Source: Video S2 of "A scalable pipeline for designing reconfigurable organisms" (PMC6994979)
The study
The authors use an evolutionary algorithm to design small multicellular bodies from passive and contractile building blocks, then try to build chosen designs from Xenopus laevis (frog) embryonic tissue.

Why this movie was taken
It records the manual build procedure, as an edited time-lapse of separate steps in different views and magnifications. Donor embryos are 1.15-1.2 mm in diameter. Embryos are microinjected with mRNA for a lineage tracer (tdTomato, red, or GFPIII, green) or for a protein that alters cell fate; in the paper Notch ICD is used to suppress multiciliated cells. Methods used include removal of the vitelline membrane and cutting of animal caps with forceps, dissociation medium, pooling of cells, and shaping with forceps and a cautery electrode with a 13 µm wire tip. For contractile builds, the paper places presumptive heart tissue between two animal caps; in fluorescence, red then marks heart-derived tissue and green epidermis. Which build each clip shows is unsure. Steps are hours to days apart; frame interval unknown. No scale bar is visible in the first and last frames.

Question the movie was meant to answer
How is embryonic tissue handled at each build step, and how do its shape and behaviour change?

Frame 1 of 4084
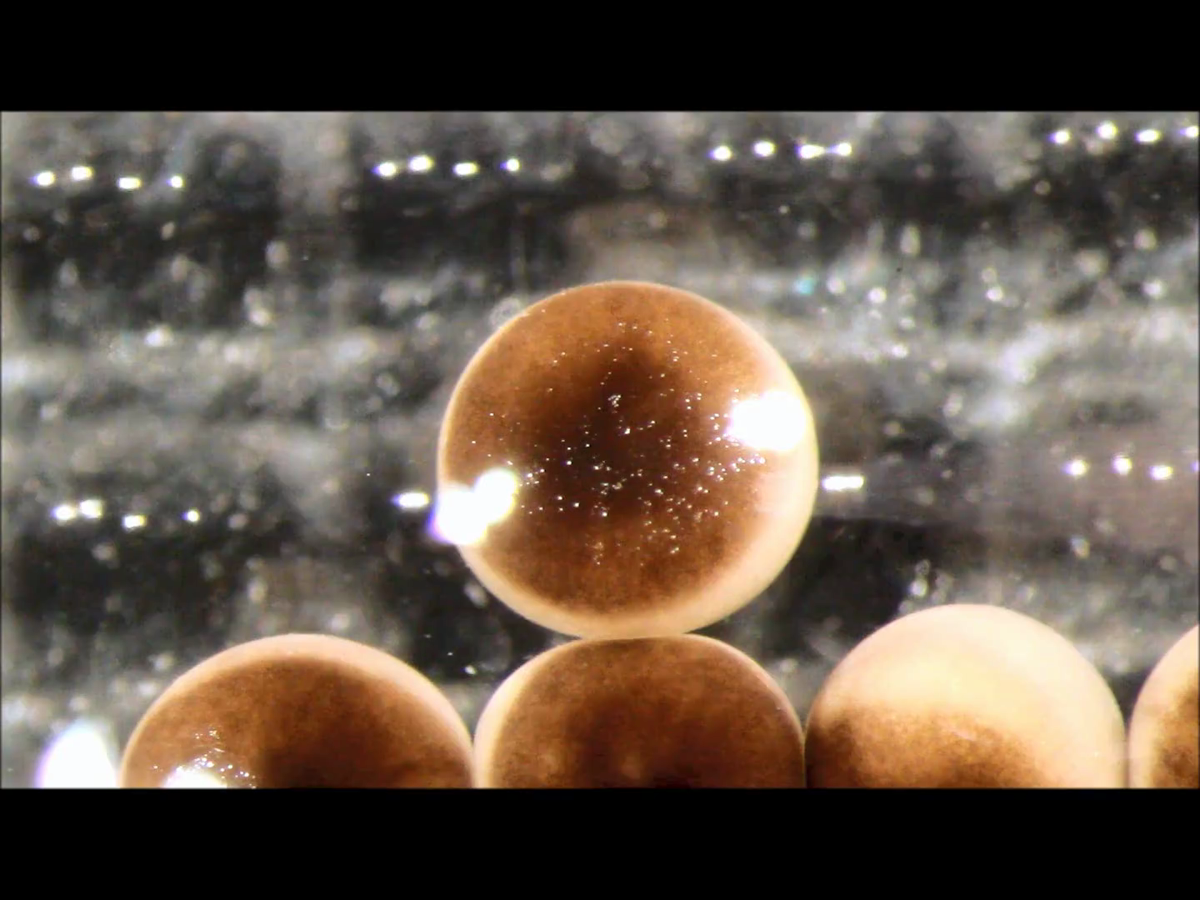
These are early Xenopus laevis embryos, each built along an animal-vegetal axis laid down in the egg. Melanin granules in the animal cortex darken one hemisphere, while dense yolk leaves the vegetal half pale. The central embryo faces us almost animal pole first, with only a rim of lighter cytoplasm showing, whereas a tilted neighbour exposes much of its pale half.

No cleavage furrow or cell boundary is resolved, and the surface is smooth and round. The embryos are therefore probably uncleaved, with cortex and yolky cytoplasm still undivided, although a late blastula with very small cells could look similar at this magnification. The darker patch near the animal pole may be concentrated cortical pigment, but one frame cannot show whether the cortex is contracting.

In normal Xenopus development, cleavage divides the stored cytoplasm without growth. The animal cap then forms the roof of the blastocoel and, left uninduced, becomes epidermis with multiciliated cells; mesoderm induced by vegetal signals supplies heart muscle. mRNA injected early is inherited by descendant cells, marking them or altering their fate. The experiment will probe whether such tissues, cut out and recombined, adhere, heal and hold imposed shapes. Here the embryos appear intact, with no injection or dissection under way.

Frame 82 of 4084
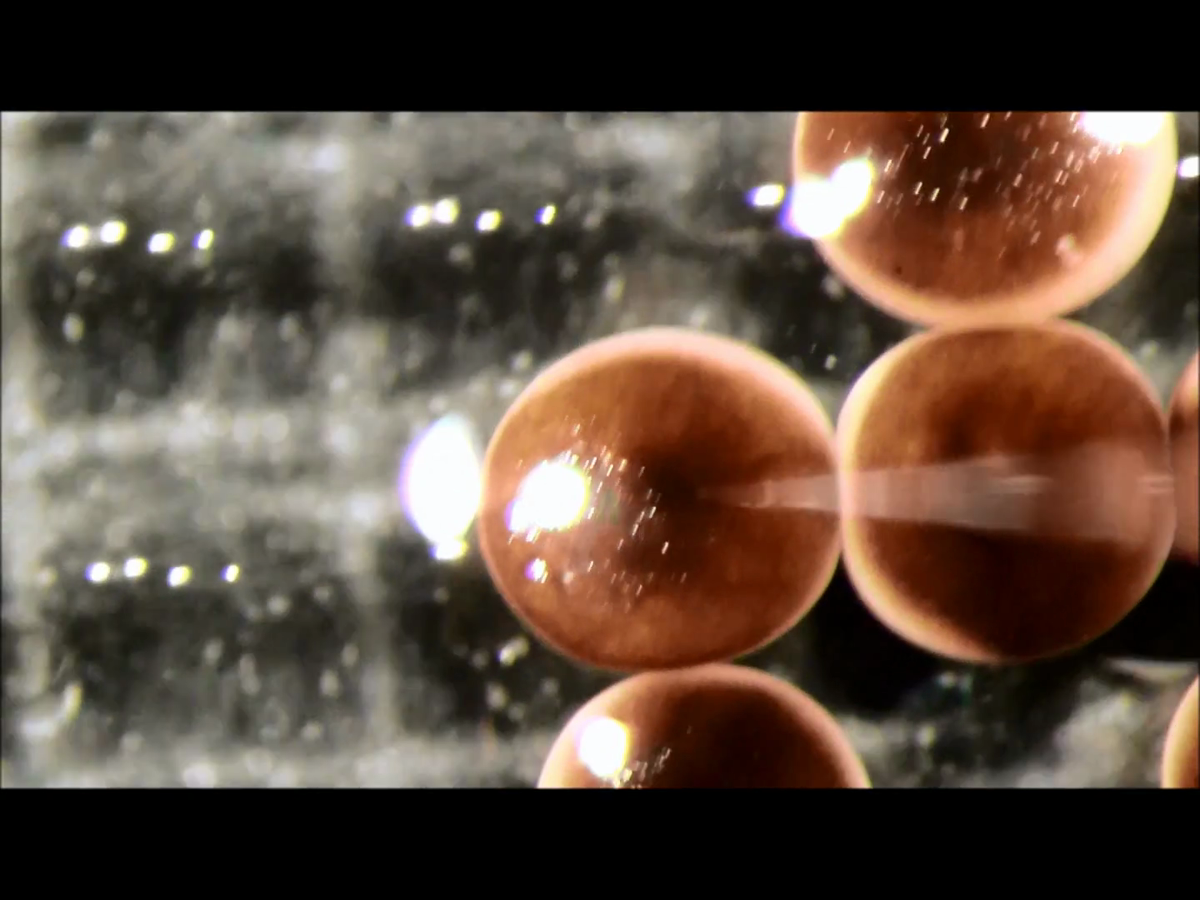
The embryos are now being microinjected, which is how foreign mRNA enters the cytoplasm before tissue is taken. A glass needle is brought to the animal hemisphere of the first embryo, where paired glints at its tip suggest that the vitelline membrane and cortex dimple before or during puncture. The needle then reaches the dark animal region of a neighbouring embryo, so the centred embryo is a different individual and its altered outline is not a shape change.

The first embryo remains round with no obvious cytoplasmic leak, consistent with a small wound contained by the membrane and contractile cortex. In other Xenopus work, calcium entry triggers membrane patching and an actomyosin ring that closes such punctures. Neither penetration depth nor fluid delivery is resolved here.

If mRNA is delivered, host ribosomes would translate it. Animal-side placement probably favours inheritance by future animal cap cells, but its identity (tracer or fate-altering) cannot be read here.

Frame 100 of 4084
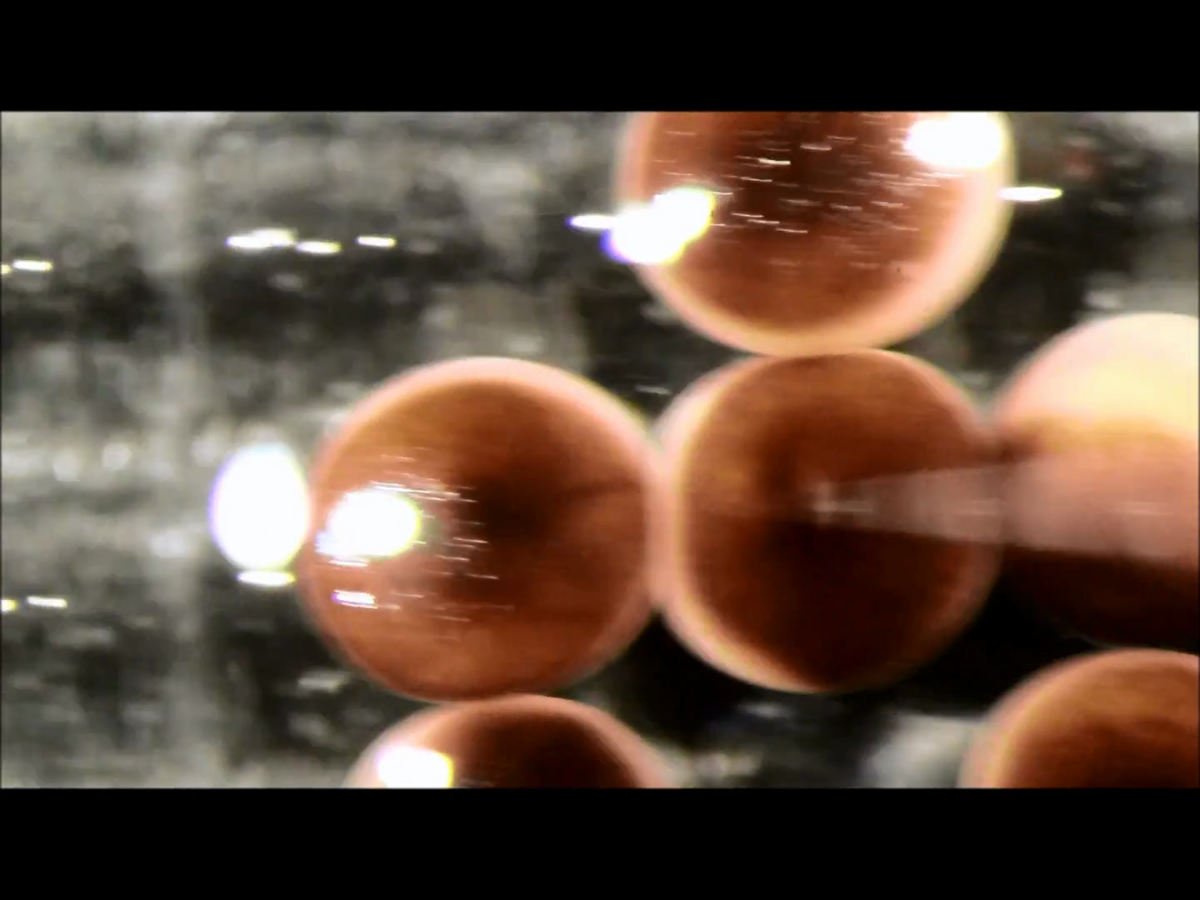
A second embryo, the neighbour reached at the end of the last step, has probably just been pierced and released, and it keeps its volume and round outline. As the visible needle shaft backs away from the dark animal pole, a small glint appears there, suggesting that the surface is locally dimpled or raised at the contact site, though a reflection could look alike. The dish then slides quickly, bringing the next embryo's animal hemisphere under the tip; its new position is transport, not embryo movement.

No cytoplasm visibly streams out, so any puncture is probably being contained by the sealing mechanism noted earlier. With the needle gone, a faint dark line runs from the pole toward one edge of this second embryo. It could be cortical pigment drawn in along an incipient cleavage furrow, which would place the embryo near first division, but the margin is not notched and motion blur makes this uncertain.

A newly exposed neighbour lies on its side, showing the border between pigmented cortex and yolky vegetal half.

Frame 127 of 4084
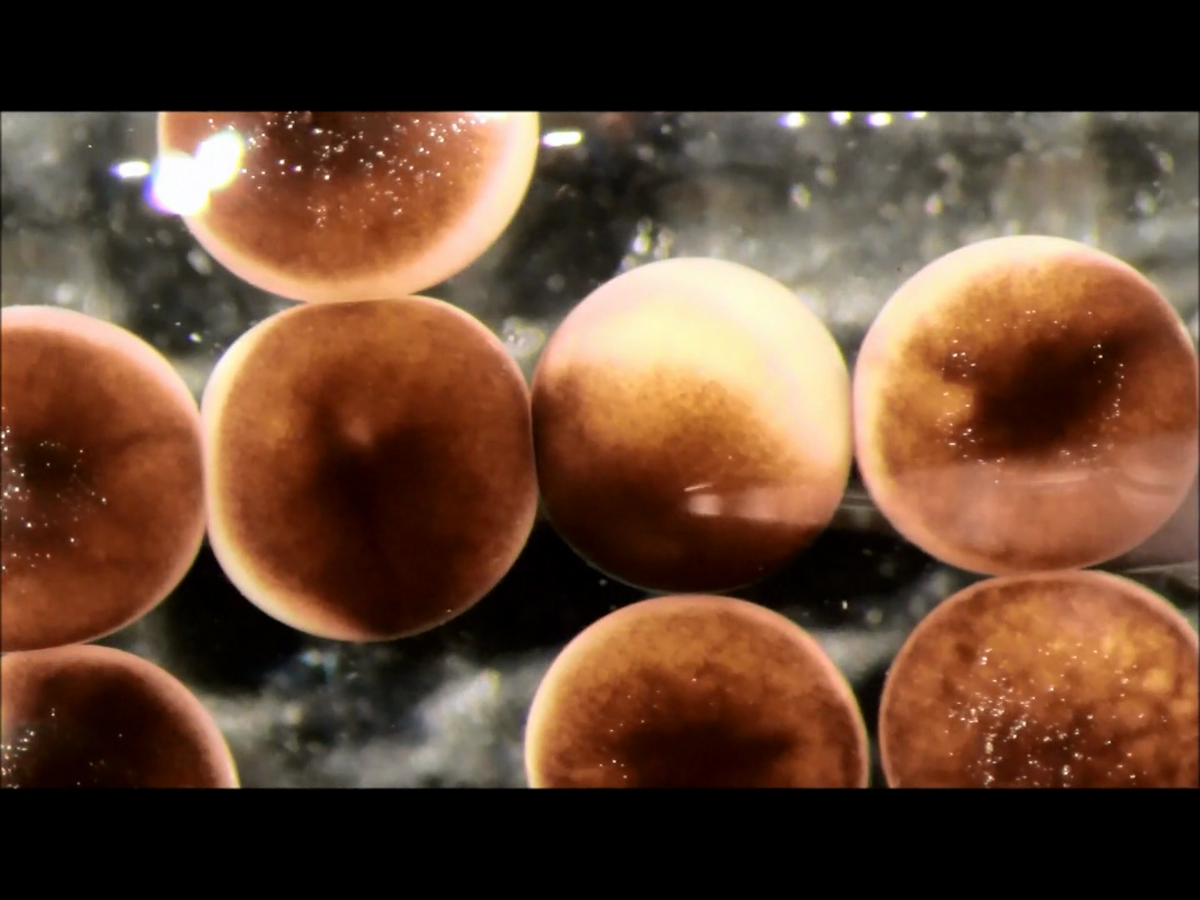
A third embryo has now been probed at its animal hemisphere and released, and its cortex holds: no yolk or cytoplasm streams out, and it stays rounded, flattened only where it presses on neighbours. A small pale spot beside its dark pole persists after the needle leaves without spreading. It could be a puncture that displaced pigment, but the spot was already visible before the last contact, so it may instead be an older contact site or the natural pale spot left at the animal pole by meiosis.

The dark line on the second embryo survives in sharp views, so it is not motion blur. The third embryo also carries a dark streak from pole to margin, and others have elongated dark polar patches. Pigment gathering along a first cleavage furrow would fit, although no furrow visibly deepens.

The needle then reaches the pigmented side of the tilted embryo. Its contents would probably enter future animal cells off the pole, but delivery remains unseen.

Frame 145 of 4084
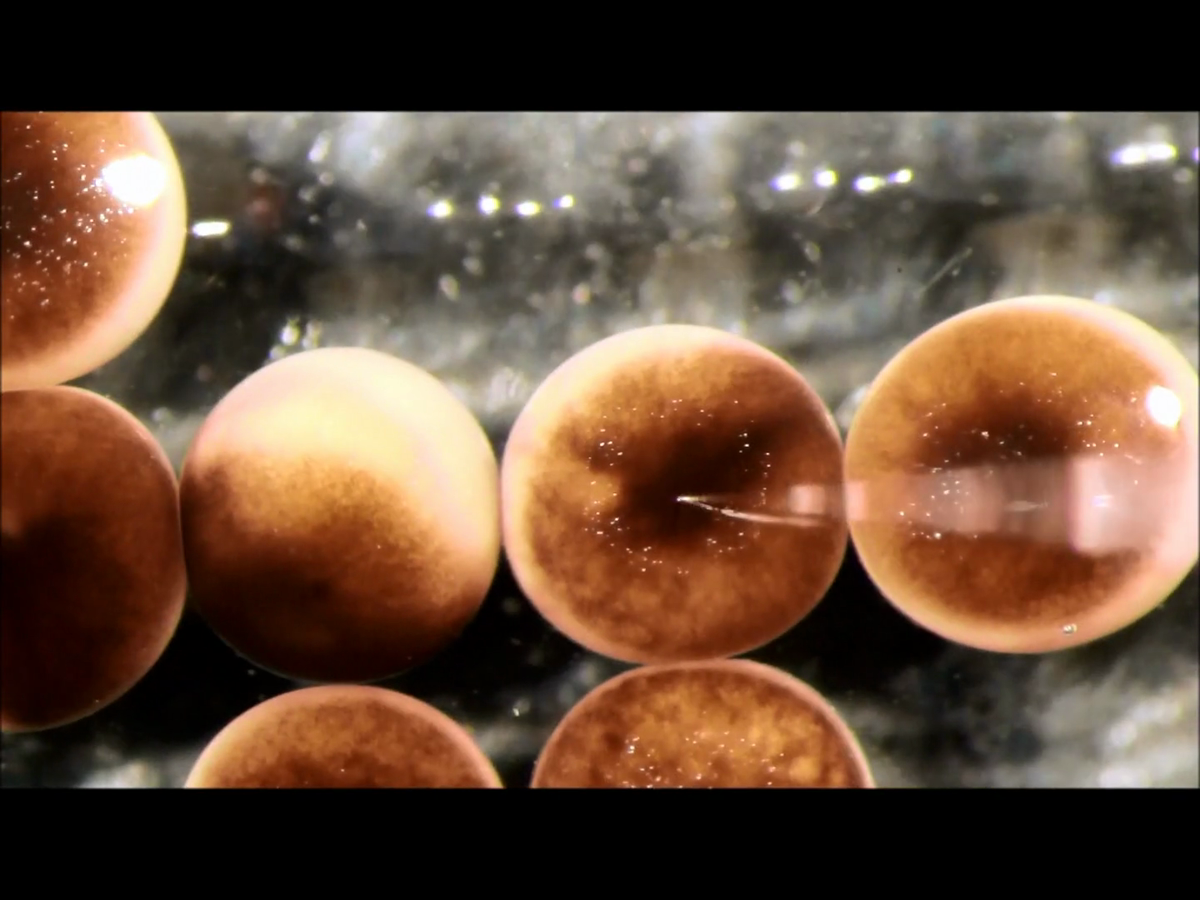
The tilted embryo keeps its shape and its sharp contrast between pigmented animal cortex and pale yolk after the needle withdraws, with no leak or spreading pale scar. A glint at the tip during contact suggests its surface was pressed or pierced, but no swelling shows that fluid entered. The dish then slides, and the needle reaches the dark animal patch of the next embryo.

That embryo is approached close to its pole, the tilted one farther down its flank. If both receive mRNA while uncleaved, it would spread through shared cytoplasm, though pole placement should favour future animal cap cells more strongly; after first cleavage, one injection would mark mainly one half.

The tilted embryo has not visibly turned its dense yolk downward. Fertilised Xenopus eggs normally right themselves inside the vitelline membrane, so it is probably held by crowding or by an injection medium such as Ficoll, which shrinks the space around the egg; failed fertilisation is another possibility. No furrow visibly advances in any embryo.

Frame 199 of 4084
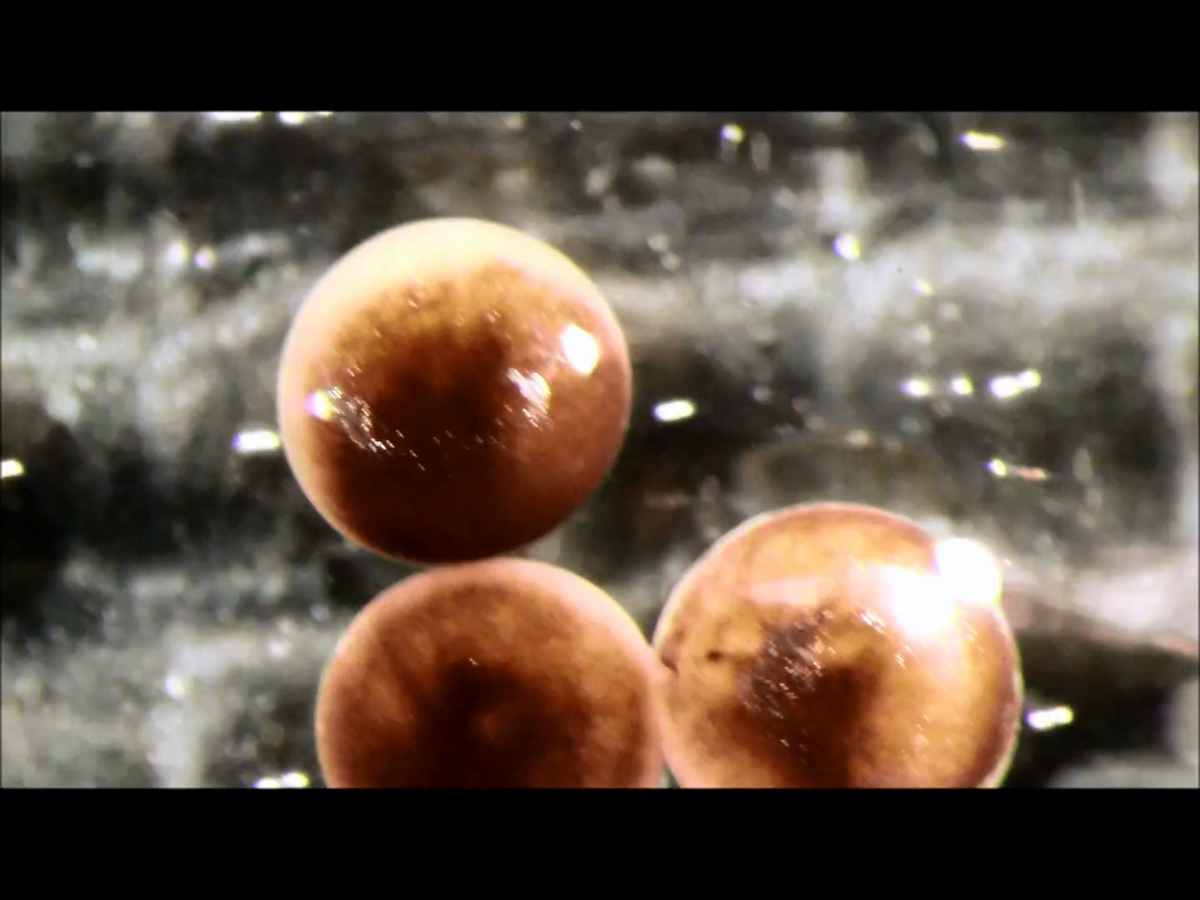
Three more embryos are worked on in turn, and those the needle has left keep their contents: the centred embryo and its neighbour remain round, with no yolk or cytoplasm escaping. A glint at the tip near the neighbour's dark pole, and another on the next embryo's pigmented flank, suggest that each surface is pressed or pierced, though delivery of mRNA remains unconfirmed.

The third embryo carries fine, broken glints on both sides of its animal hemisphere. They are there before the needle tip closes in and persist afterwards, so they are not wounds. They probably come from a wrinkled vitelline membrane, which would fit fluid loss from the space beneath it in Ficoll, although jelly remnants could look similar.

The embryo approached last has blotchy animal pigment and small dark specks, already present before the needle reached it. Its cortical melanin is unevenly distributed, perhaps reflecting batch variation, poor egg quality or failed fertilisation. No embryo shows a deepening furrow, so division still cannot be confirmed.

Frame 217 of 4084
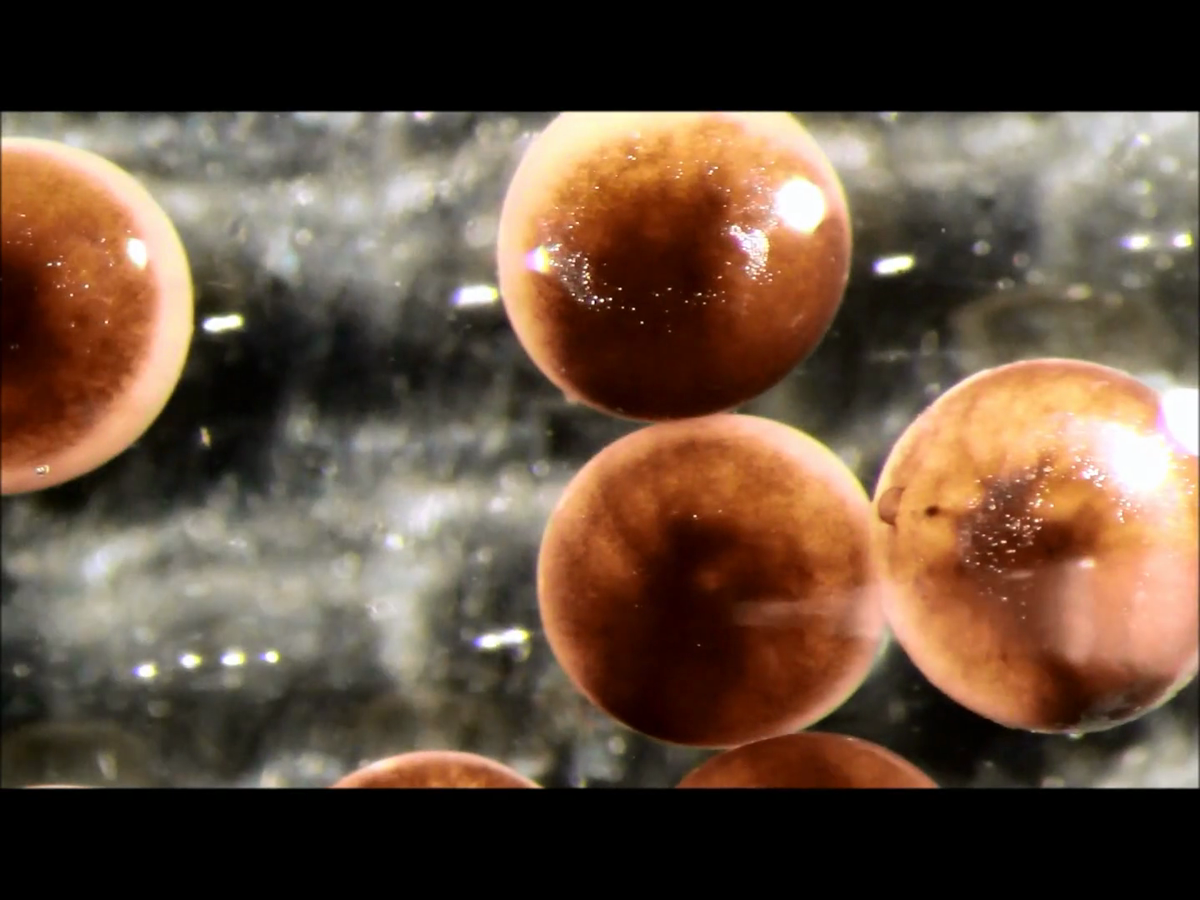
The blotchy embryo takes a needle contact beside its dark animal patch and keeps its rounded form, with no cytoplasm or yolk streaming out as the dish moves on. A bright point at the tip suggests its surface was pressed or pierced; delivery of mRNA is still unproven. The needle now crosses above this embryo toward the adjacent one's animal pole, where its out-of-focus tip does not establish contact. The small pale spot there predates this approach, so this approach did not make it.

The blotchy embryo also has a small, pigment-edged bulge on its flank, near a dark speck. Part of it was visible before the contact, so it is not a fresh leak. It looks too large for a polar body and may be cytoplasm extruded through an older wound and trapped by the vitelline membrane, or attached debris. A thin clear rim along the opposite margin probably marks that membrane standing off the cortex, which would help confine any leakage. No furrow advances.

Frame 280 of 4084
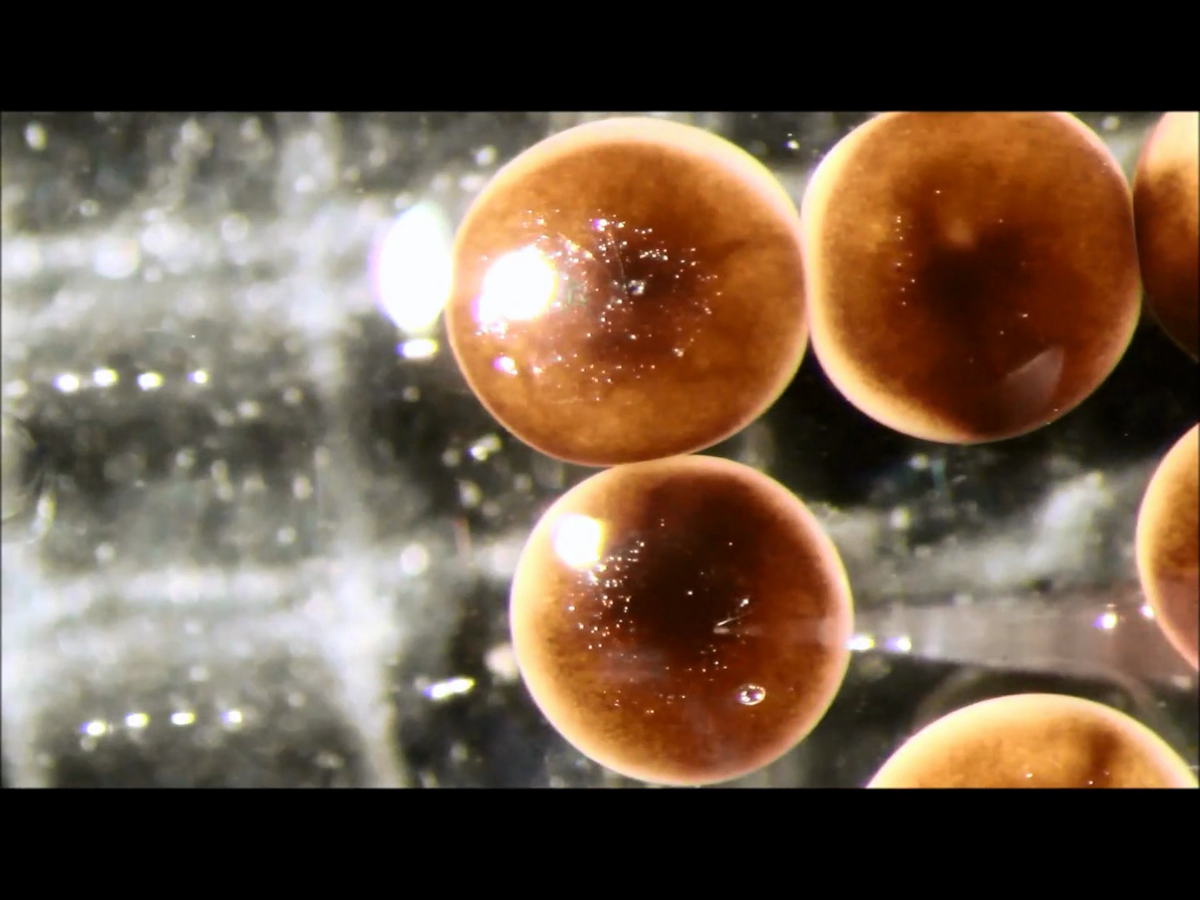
The injection round continues, and the embryos keep holding their contents: four more take the needle in or near their animal pigment, and none visibly collapses or streams yolk. A bright tip beside the first of these embryos' pale spot suggests the contact left unconfirmed last time has now occurred.

Two embryos from the start of the session appear to be back in view, recognised by their order, the dark line on one and the pale polar spot on the other. Neither shows a spreading scar, and the tilted embryo beside them still has its yolk facing up. On the embryo with the dark line, a small bright spot with fine radiating threads now sits at the pole, where a glint appeared at contact; it is probably the vitelline membrane puckered around a needle hole, and the best sign so far that a surface was pierced. A pale spot on a separate embryo, like the one seen before, favours the natural meiotic spot over a needle wound. The dark line has not deepened into a furrow, which weakens the cleavage reading unless little time has passed.

The mottled embryo bears a small marginal tag that precedes needle contact, so it is not a fresh leak; it may be old extruded cytoplasm or debris. mRNA delivery remains unseen.

